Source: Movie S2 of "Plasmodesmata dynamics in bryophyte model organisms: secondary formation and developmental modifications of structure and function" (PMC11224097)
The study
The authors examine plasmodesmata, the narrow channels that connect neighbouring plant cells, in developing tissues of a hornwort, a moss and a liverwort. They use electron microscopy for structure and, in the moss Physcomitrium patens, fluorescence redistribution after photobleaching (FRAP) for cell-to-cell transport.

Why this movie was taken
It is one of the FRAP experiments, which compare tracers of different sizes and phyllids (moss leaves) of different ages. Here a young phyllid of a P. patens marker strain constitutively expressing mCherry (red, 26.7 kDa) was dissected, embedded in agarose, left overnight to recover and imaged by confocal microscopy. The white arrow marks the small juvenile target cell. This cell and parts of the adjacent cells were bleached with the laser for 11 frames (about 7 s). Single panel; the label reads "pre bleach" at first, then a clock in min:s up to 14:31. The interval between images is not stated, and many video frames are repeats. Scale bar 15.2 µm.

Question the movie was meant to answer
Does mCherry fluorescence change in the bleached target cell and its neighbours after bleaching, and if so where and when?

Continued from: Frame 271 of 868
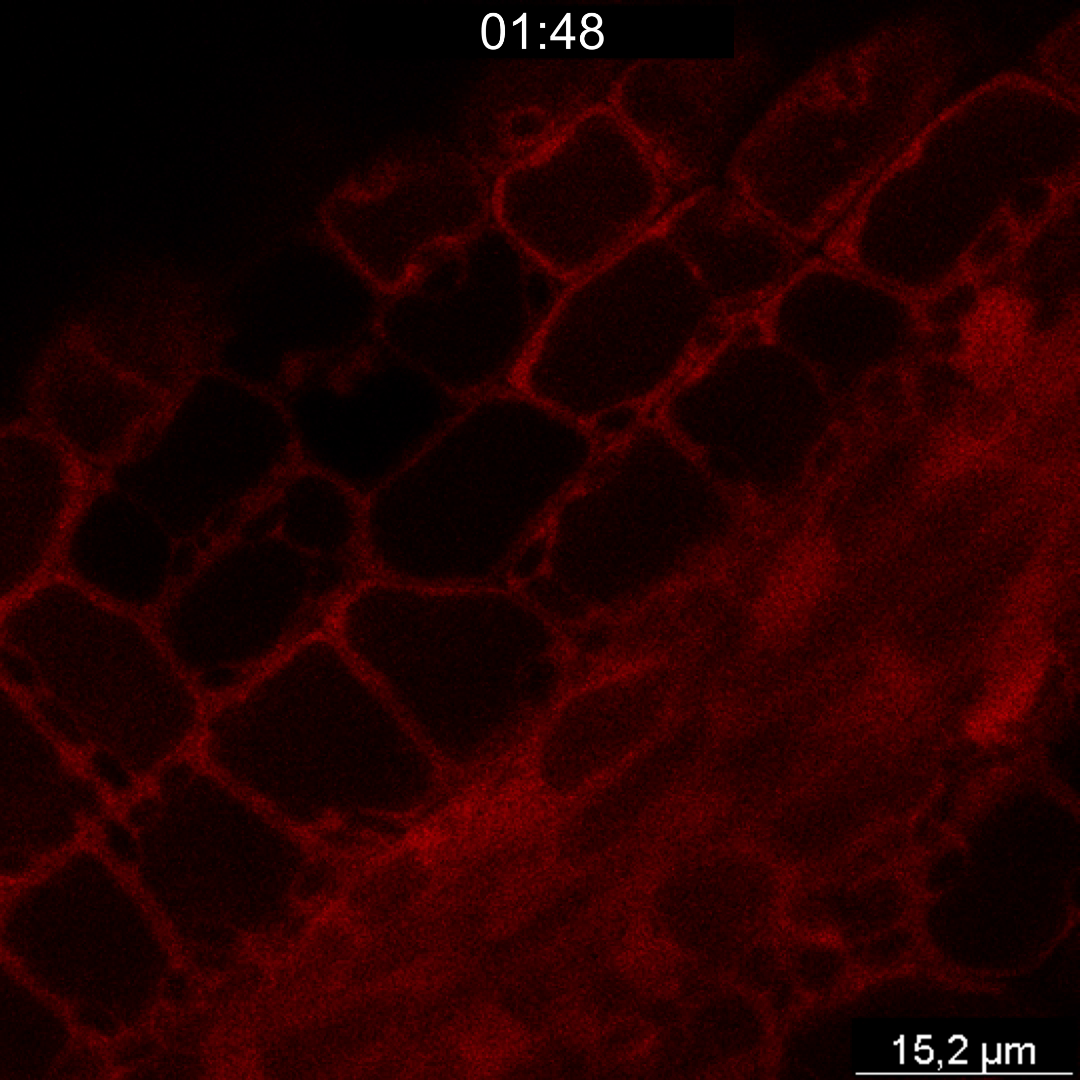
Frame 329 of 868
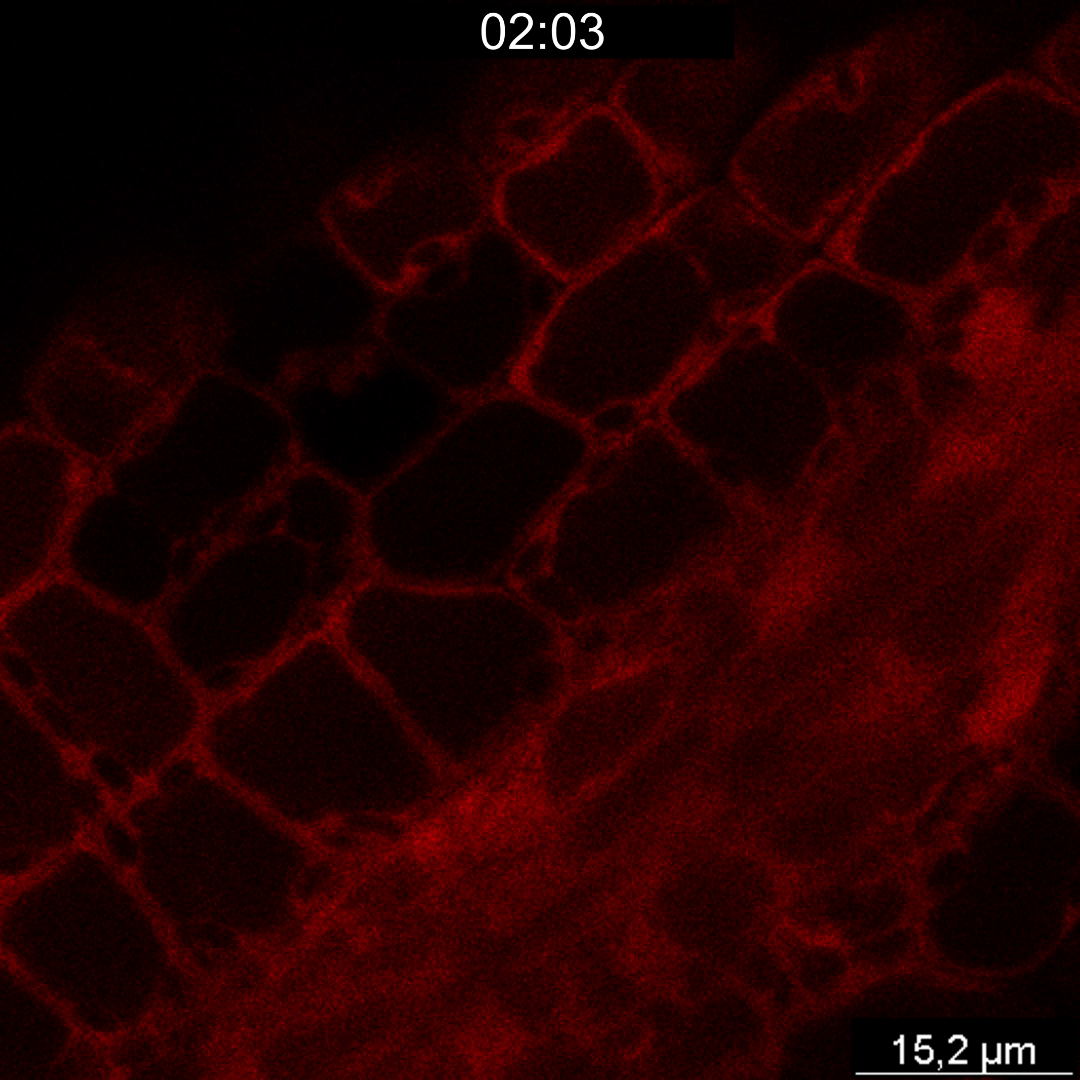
The target cell holds its slight mCherry recovery at 2:03, only 15 s after the last image, without a clear further step. The faint second layer on its side of the inner wall persists, and signal still fills the gaps between the ovals at its outer edge. The faint border of the edge cell outside it also persists, with slightly more haze inside, so the hint of recovery there has survived another image. The dimmed neighbours keep their step in brightness with the cells beyond, as expected if plasmodesmatal exchange is slow on this timescale.

The bright edge cell is rearranging its cytoplasm: a second dark oval, probably a chloroplast, now shows at the wall it shares with the dimmed neighbour, ringed by its brighter cytosol and next to the neighbour's bulging one. The bright patch noted there at 1:48 was therefore probably at least partly this edge cell's own cytosol, which weakens the case for mCherry crossing at that spot. Whether the oval moved or came into focus is unclear.

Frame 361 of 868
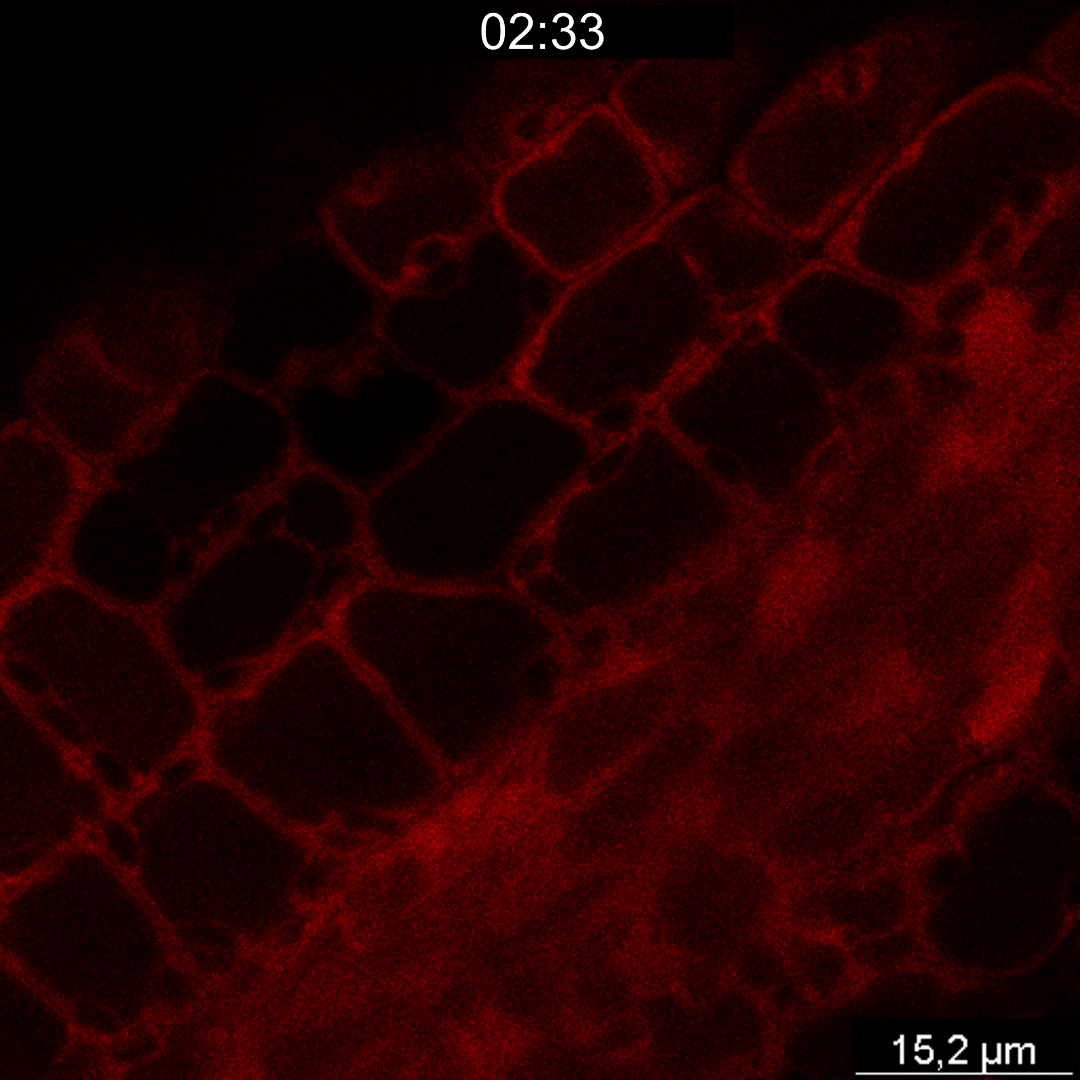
The target cell continues to regain mCherry slowly by 2:33. The glow at its outer edge looks more spread out because the gaps between the ovals are filling, as expected of cytosol becoming fluorescent around them, and a weak second layer remains on its side of the inner wall at roughly a fifth of its former brightness. The edge cell outside it stands out more clearly as a dark space with a faint border. The dimmed neighbours still lie below the brighter cells, so the slope needed to drive mCherry inward through plasmodesmata remains, although the pathway itself is not seen.

In the unbleached inner tissue, several bright ovals a few micrometres long, probably nuclei that free mCherry has entered through their pores, keep the brightness they had before the bleach. Their steadiness makes a general rise in signal a poor explanation for the target's gain. The paired ovals beside the bright edge cell are also better outlined, with the brighter ring on that cell's side, supporting the earlier reading that this signal is largely its own cytosol.

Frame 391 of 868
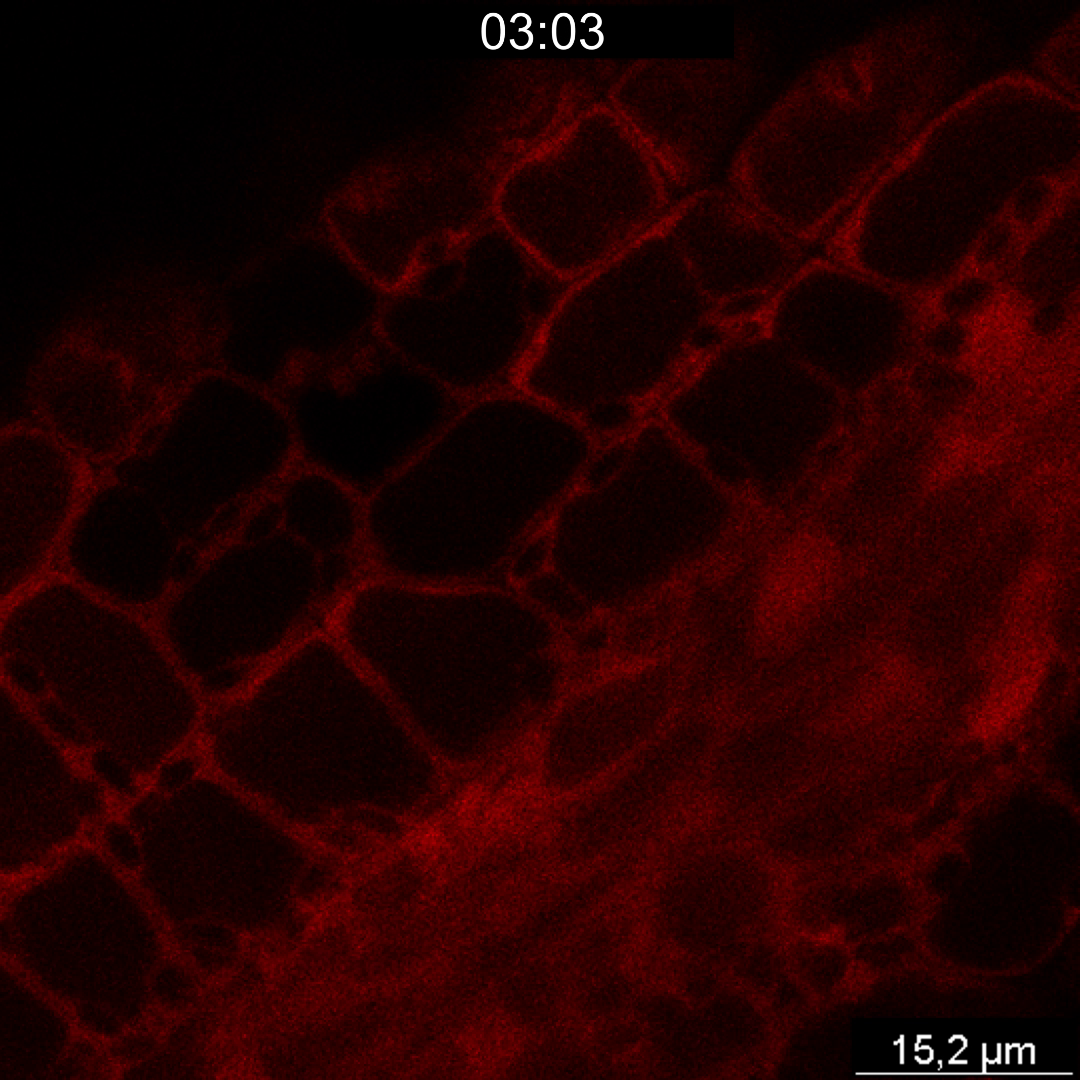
The target cell keeps its partial mCherry recovery at 3:03 but adds little that is clear in 30 s. The band at its outer edge is about as bright as before, while the cytosolic layer on its side of the inner wall, perhaps a quarter of its former brightness, is easier to separate from the neighbour's. The neighbour's layer has strengthened as well, which fits slow supply from farther out through plasmodesmata. The edge cell beyond the target keeps its faint border. The target's vacuole still looks nearly black, but that space holds little cytosol and so says little about recovery.

Dark ovals, probably chloroplasts, now interrupt the cytosolic strip between two unbleached cells nearer the inner tissue, while the pair beside the bright edge cell looks flatter. On the target's other side, an edge cell shows a dark, rounded interior, probably its vacuole, where its cytosol looked diffuse. Such changes in several separate cells at once suggest a slight focal shift, perhaps with some organelle movement, rather than mCherry redistribution. The probable nuclei in the inner tissue persist, still brighter than their surroundings.

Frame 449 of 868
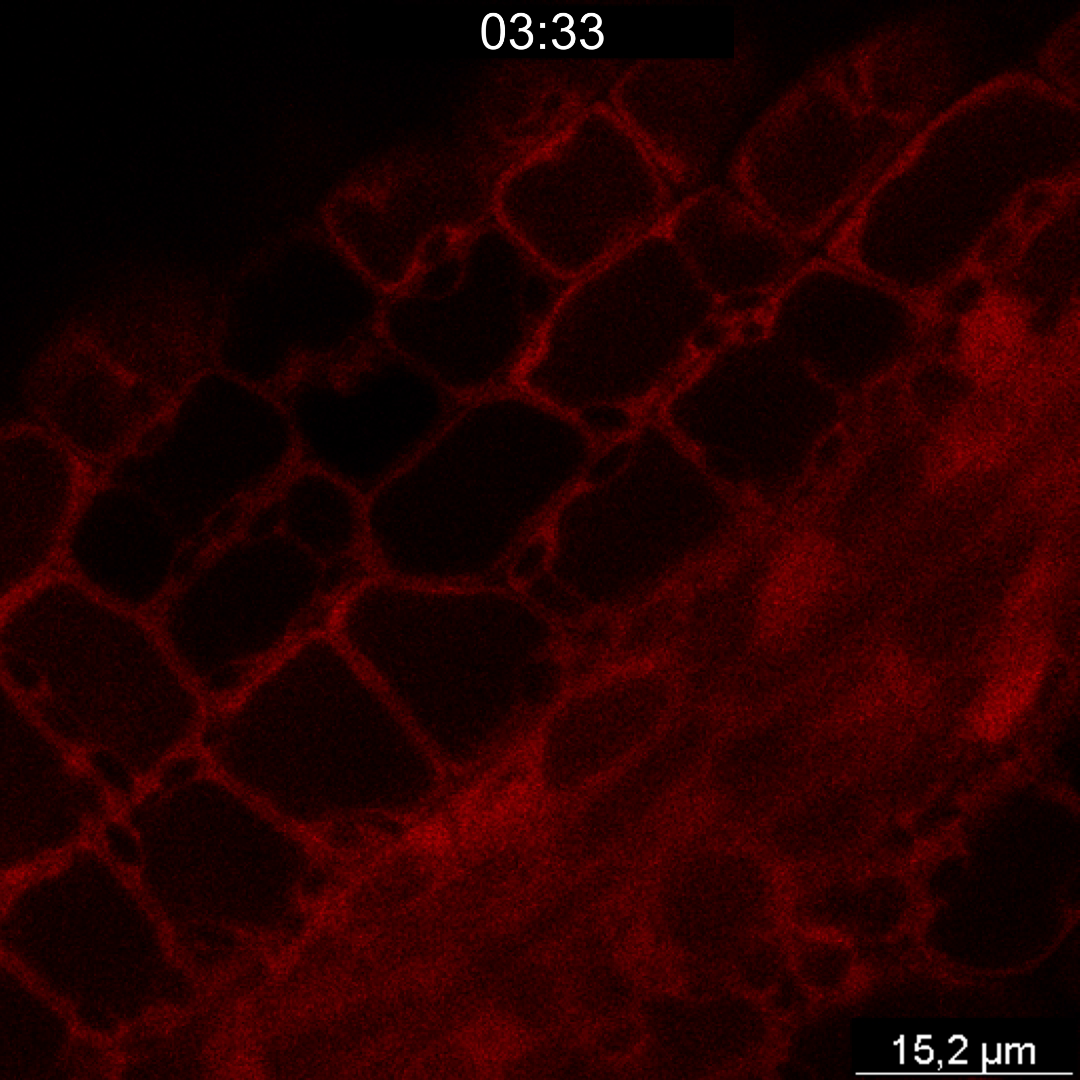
The target cell gains a little more mCherry by 3:33. Signal between the ovals at its outer edge is stronger and joins them into a patchy band, and a layer of cytosol at about a quarter of its former brightness lies on its side of the inner wall. The edge cell outside it now has a faint but traceable border along much of its outer side, so it too is probably recovering. The dimmed neighbours keep their step with the brighter cells, so exchange through plasmodesmata, the likeliest source, has not levelled the tissue.

Unbleached cells nearer the inner tissue keep rearranging their cytoplasm. Dark ovals ringed by cytosol, probably chloroplasts, have become distinct along several walls, including one beside a vacuole near the inner tissue. The cytosol between that vacuole and the next now reaches only partway across. It may be a strand or fold between two lobes of one vacuole, or a tilted boundary leaving the optical plane. Because these cells were far from the bleach, such local changes reflect organelle movement or focus. They make any single bright spot beside the target weak evidence, but a gain repeated along both its inner and outer sides is harder to explain that way.

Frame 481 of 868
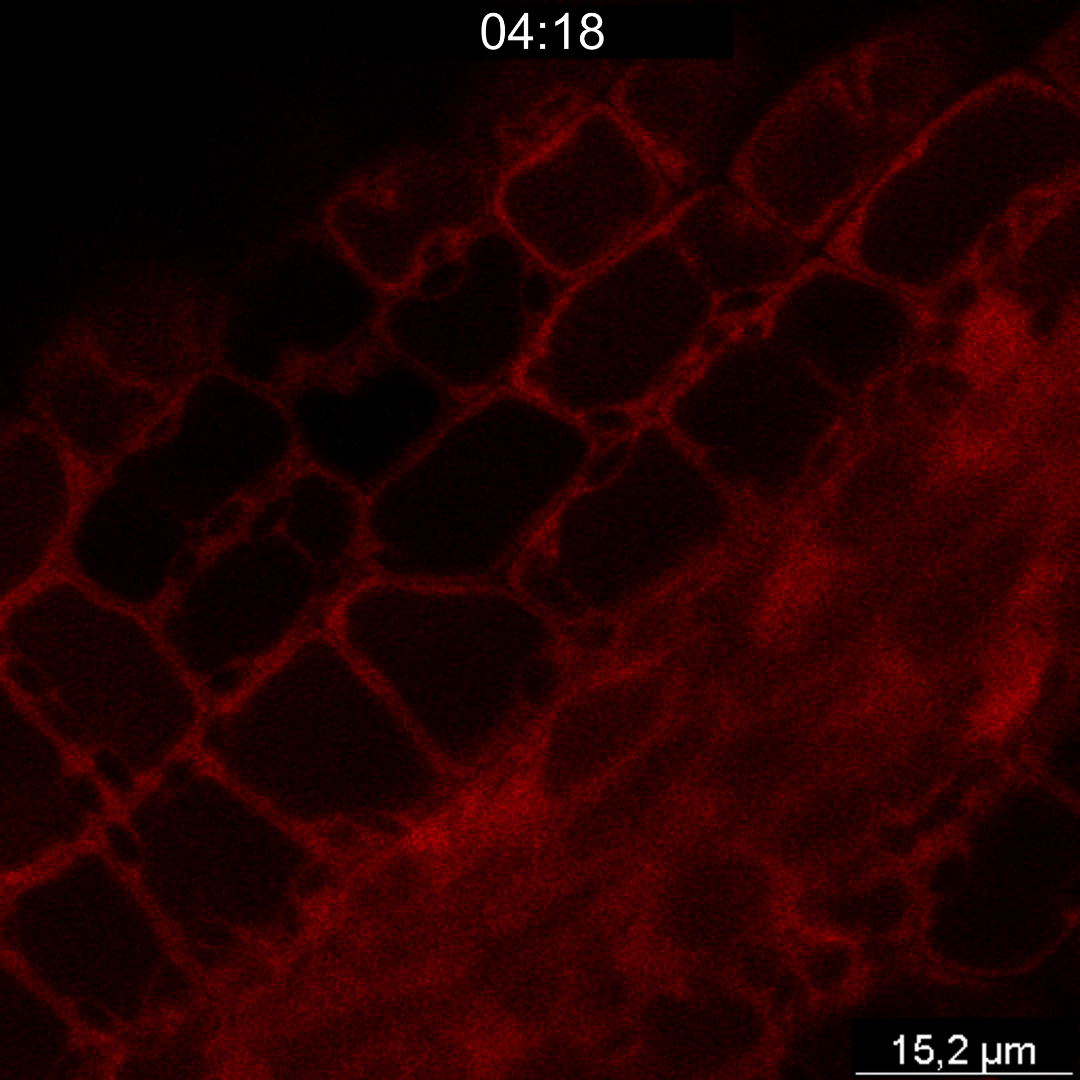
The target cell's mCherry recovery becomes easier to see by 4:18. The patches along its outer edge have joined into a nearly continuous band as the gaps between them brighten, and the cytosolic layer on its side of the inner wall has widened the faint line that was once the neighbour's alone. Part of the outer band may belong to the edge cell, which keeps a faint border of its own. Gains on two sides of the target fit protein entering through plasmodesmata and mixing quickly within the cell. The dimmed neighbours still keep their step with the brighter cells.

Cytoplasm also moves in the dimmed neighbour on the side away from the bulging chloroplast. The faint cytosolic line between its two dark spaces has become weaker and incomplete near the edge cells, so they are probably lobes of one vacuole separated by a fold or strand that is pulling back or leaving the optical plane. Cytosol around the probable chloroplasts below this vacuole is better outlined. With the inner vacuole blurring over the same interval, slight focal drift probably contributes. Neither change requires mCherry to cross a wall.

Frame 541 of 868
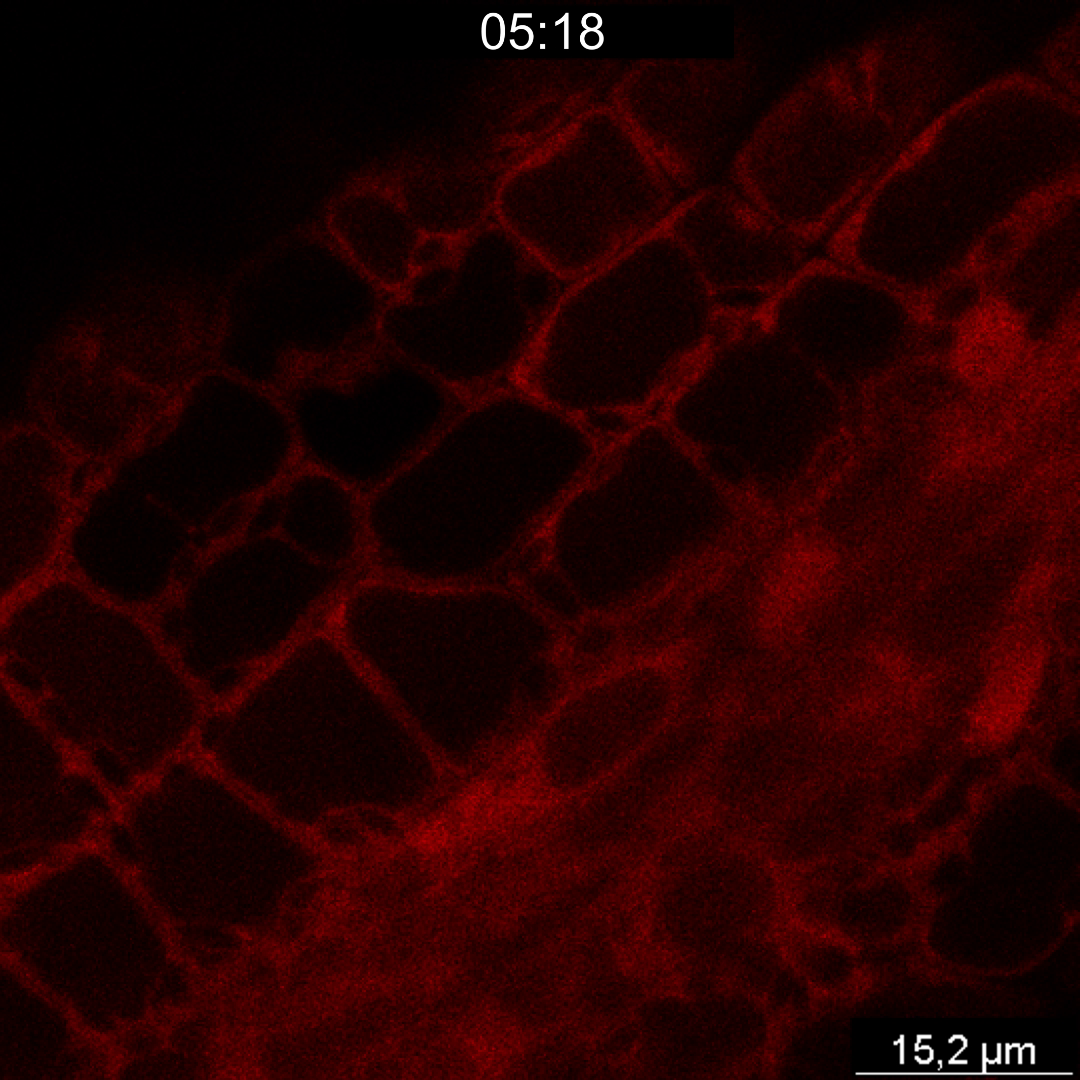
The target cell has regained more mCherry by 5:18. The band along its outer edge is now fairly even, and its inner walls carry two layers of cytosol again, the target's weaker than its neighbour's and roughly a quarter of its former brightness. The target's black interior is mostly vacuole, which free cytosolic mCherry would not fill, so these rims are the better measure. The edge cell outside it shows a clearer border too. A gradual return over minutes, after the neighbours' fast internal mixing, fits import through plasmodesmata, although new synthesis could add to it.

The bright edge cell has visibly reorganised. A cytosolic strand now closes off a rounded vacuole lobe, beside better-outlined probable chloroplasts. In the unbleached inner tissue, a vacuole outline also sharpens, so focal drift probably contributes alongside real cytoplasmic movement. Such drift may alter the outer band, but it would not readily restore a separate layer along the inner walls.

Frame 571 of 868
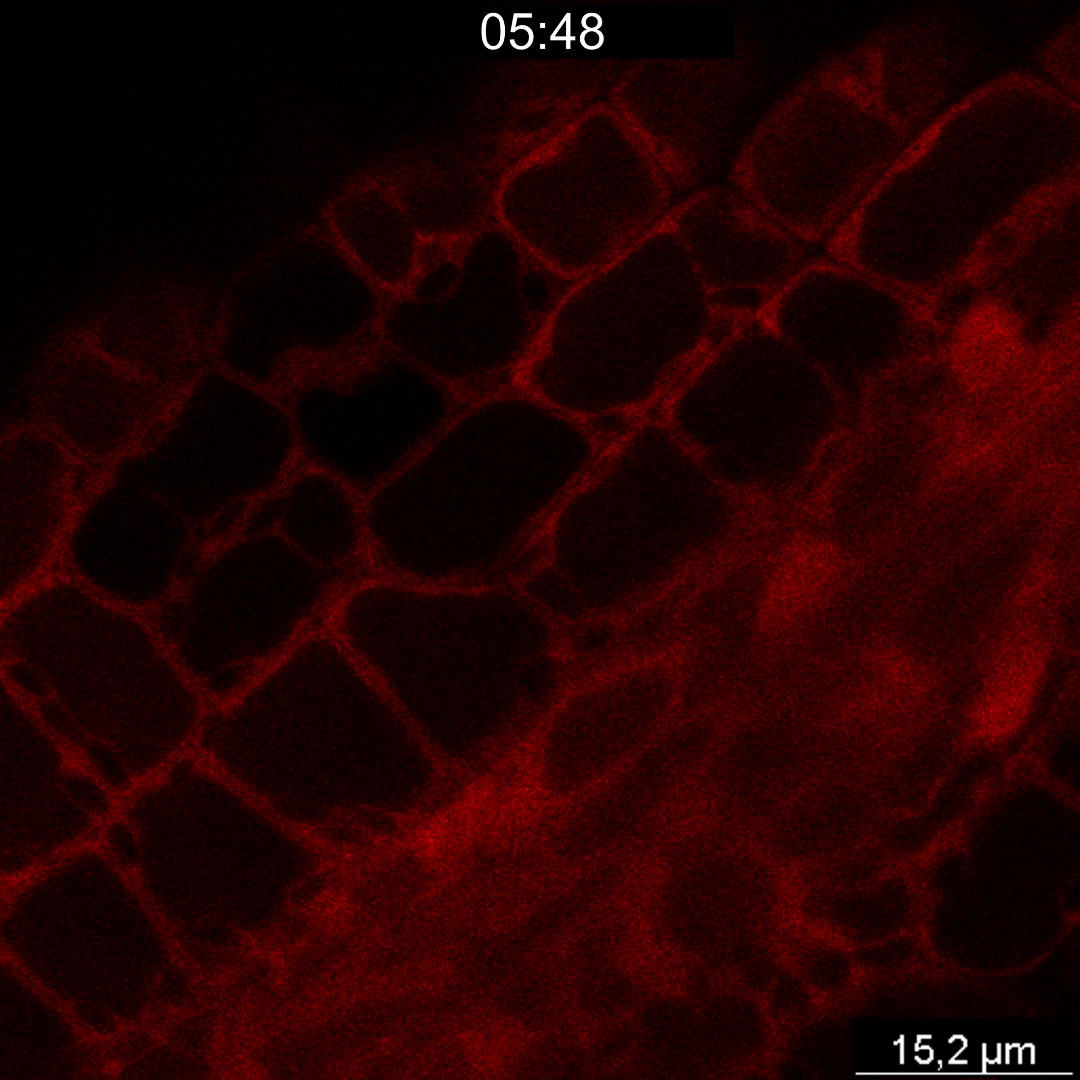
The target cell continues to regain mCherry by 5:48. Its outer band is somewhat brighter and more continuous, and a cytosolic layer of its own, about a third of its former brightness, is traceable beside the neighbour's along the inner wall. Its vacuole region stays darker than those of its neighbours, but that space is a poor guide to cytosolic protein. Slow entry through plasmodesmata explains gains on both sides of the cell, while edge-cell cytosol along the shared outer wall could account only for part of the outer band.

Organelles and cytosol keep shifting around it. Of the paired ovals beside the bright edge cell, probably chloroplasts, the outer one has lost its dark centre and cytosolic signal fills its place, while the inner one remains distinct. In the unbleached inner tissue, one vacuole's outline sharpens as the next one's margin blurs. Such changes far from the bleach again suggest slight focal drift together with organelle movement, which limits the reading of any single step.

